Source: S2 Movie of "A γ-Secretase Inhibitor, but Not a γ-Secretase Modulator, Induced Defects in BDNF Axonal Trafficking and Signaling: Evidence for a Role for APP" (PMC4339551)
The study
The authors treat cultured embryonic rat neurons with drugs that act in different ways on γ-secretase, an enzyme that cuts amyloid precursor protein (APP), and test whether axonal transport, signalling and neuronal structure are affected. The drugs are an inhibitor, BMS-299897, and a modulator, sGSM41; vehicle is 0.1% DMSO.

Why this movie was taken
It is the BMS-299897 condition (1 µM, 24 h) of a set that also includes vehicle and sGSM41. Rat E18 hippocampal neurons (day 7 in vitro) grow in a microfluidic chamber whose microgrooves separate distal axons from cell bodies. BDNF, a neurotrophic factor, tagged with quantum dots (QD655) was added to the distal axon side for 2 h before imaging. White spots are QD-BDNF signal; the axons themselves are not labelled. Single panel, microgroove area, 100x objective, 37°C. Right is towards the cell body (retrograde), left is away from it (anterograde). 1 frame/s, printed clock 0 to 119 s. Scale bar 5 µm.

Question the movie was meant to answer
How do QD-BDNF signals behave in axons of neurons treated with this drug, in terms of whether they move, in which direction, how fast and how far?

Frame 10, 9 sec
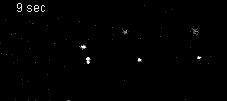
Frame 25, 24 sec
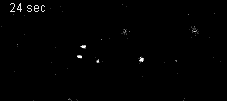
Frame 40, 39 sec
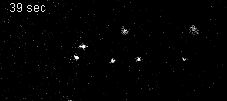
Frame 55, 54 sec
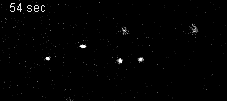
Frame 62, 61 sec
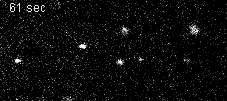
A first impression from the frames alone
Three carriers on one line never pass each other, and the parked mid-groove carrier looks like a plug approached from both sides. Seen: these three QD-BDNF carriers lie on nearly the same line and keep their order throughout. The parked one stays within about 1.4 µm. The creeping carrier reaches it from the distal side, overlaps it at about 94-104 s, and then slips back. The dim carrier approaches from the cell-body side, is last seen about 2 µm short of it at 68 s, and is not identified again. Inference: the parked carrier may mark a local block or jam, such as a varicosity, docked organelle, actin patch or microtubule gap, on a thin axon. If so, poor net retrograde progress could come from one local obstacle and not from weak motors. Order during the overlap is inferred from the lobes' unchanged sideways offset.

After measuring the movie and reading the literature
A slow carrier meets a parked one once
In one drug-treated neuron movie, a slow BDNF-carrying particle reaches a barely moving one, drifts alongside it for several seconds and then backs away, a single event that hints at an interaction but does not show that the axon is blocked.

What cannot be settled comes first. There is one encounter in one movie, no axon or obstacle label, and no passing rate for any condition. Local blockage and a drug effect are therefore untested.

What is seen. A slow QD-BDNF carrier creeps toward the cell body at about 0.10 µm/s, reaches a nearly parked carrier at about 87 s, merges with it optically at 98-104 s, and backs off 1.0 µm between 105 and 118 s. The lobes keep the same lower-left/upper-right arrangement before and after, so no pass is the likeliest reading, though frames at 99-102 s cannot decide it.

The third carrier does not hold up as described. Two dim spots are present at 13 s, dim signals shuttle for about a minute, and the last clear detection is 2 µm short of the parked carrier. No contact is shown, so 'approached from both sides' reduces to one encounter plus one lost, blinking signal.

Is it a plug? Failing to pass is weak evidence: resampling the creeper's own steps with no obstacle leaves it no farther than the parked carrier in 24-62% of runs, depending on the steps used. It had also stalled for about 20 s more than 4 µm away. And the parked carrier moves: it shifts 1.1 µm toward the cell body together with the creeper at 93-107 s, unlike a fixed obstruction.

One measurement goes against a purely chance meeting. The creeper's retreat (6.8 px) exceeds anything in its 71 s record before contact (2.6 px), and resampling reproduces it in at most 0.4% of runs. Its net advance in the last 31 s is below all 41 overlapping earlier windows. With the joint shift (correlation 0.80, between the 95th and 99th surrogate percentiles), a brief interaction is a live rival. It remains one event, tested after it was noticed, in partly saturated pixels. Other carriers in the movie reverse with nobody parked beside them.

Elsewhere, a carrier overtakes a slowing one at 84-87 s in the vehicle movie, about 0.5 µm to its side, and two carriers on one line appear to swap order at 64-69 s in the sGSM41 movie. Both identities are inferred. A vehicle meeting at 69-71 s may be a non-pass. S4-S6 gave nothing to score.

Fig 2B shows the first 90 s, with the convergence but not the retreat; the passages read do not discuss encounters. Stopping and turning at obstacles, and tandem motion, are already described, as are close BDNF-QD pairs.

Verdict: a real, single encounter with an unusual retreat; the plug is not supported and an interaction is undecided.

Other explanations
1. Brief interaction of the two carriers (adhesion, pushing, tethering), about 25%. For: joint 7 px shift with 3-5 px spacing, then an unusually large retreat. Against: n = 1, chosen after seeing it; saturated lobes share fit error; the shift is within about 1 px of the parked carrier's usual range; overlapping surrogates.
2. Local block or plug (first reader), about 15%. For: no pass in 1 of 1 encounters and the unusual retreat. Against: the parked carrier moved 1.1 µm with the creeper; major stalls lie elsewhere; approach from the other side rests on blinking signals with no contact shown. The needed tests (axon, mitochondria, actin or microtubule label; passing rates over many encounters) cannot be run on these movies.
3. Identity swap or pass hidden at 98-104 s, about 5%. For: one-spot fits as good at 99, 100, 102 s; brightness blinks. Against: same lobe direction before and after.
4. Other, about 5%.
Separate neurites remain possible under the first and are not excluded: the shuttling carrier crosses the creeper at 5-22 s with 0.7-0.9 µm offset and at x 105-115 its path is 5-7 px from the creeper's.

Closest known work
Nearest: PMC10645962 (opened), iSCAT cargo tracking. Same: cargo stops at an obstacle, jiggles and retraces its path, is turned by a head-on collision, and cargos move in tandem for >130 s. Differs: the obstacle was imaged, and it is not BDNF in drug-treated axons. Left as new: only one unlabelled example in a QD-BDNF axon movie.
PMC9008462 (opened): QD-BDNF in DRG axons. Same: back-and-forth, stationary (77/400 in microchannels) and resumed motion, rare close pairs (<1 µm) in active transport (6/202, cell-body compartment). Differs: DRG, no γ-secretase drug, no failed pass in passages read.
PMC6823667 (opened): review; stationary cargo and actin-rich regions can impede cargo (citing Sood 2018), and motors can bypass or reverse. The Sood paper did not come up in search and was not opened.
PMC9952218 (opened): QD-BDNF pauses and reversals in Huntington neurons; no passing analysis in passages read.
PMC13131845 / PMC13131547 (abstract only): model of mitochondrial collisions and jams.

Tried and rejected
- Dim carrier after 68 s, matched filter: weak peaks at x 152-155, but a comparable excess there in the one comparable earlier frame; not accepted as an arrival. The filter's normalisation failed in most frames before 17 s; those were not used.
- Drift as cause of the joint shift: static spots move under about 0.4 px in x between block means; rejected.
- Duplicate frames: none.
- Brightness for identity: unusable (blinking, saturation, per-frame display changes).
- First claim that the whole encounter was unremarkable: withdrawn after a check, which shows the retreat exceeds the creeper's pre-contact record.
- Automatic pair counting in S4-S6: false pairs from a blob and noise; not used as a passing rate.
- S1 meeting at 69-71 s: order may be kept there, so left unscored. It is a possible second non-pass, in vehicle.

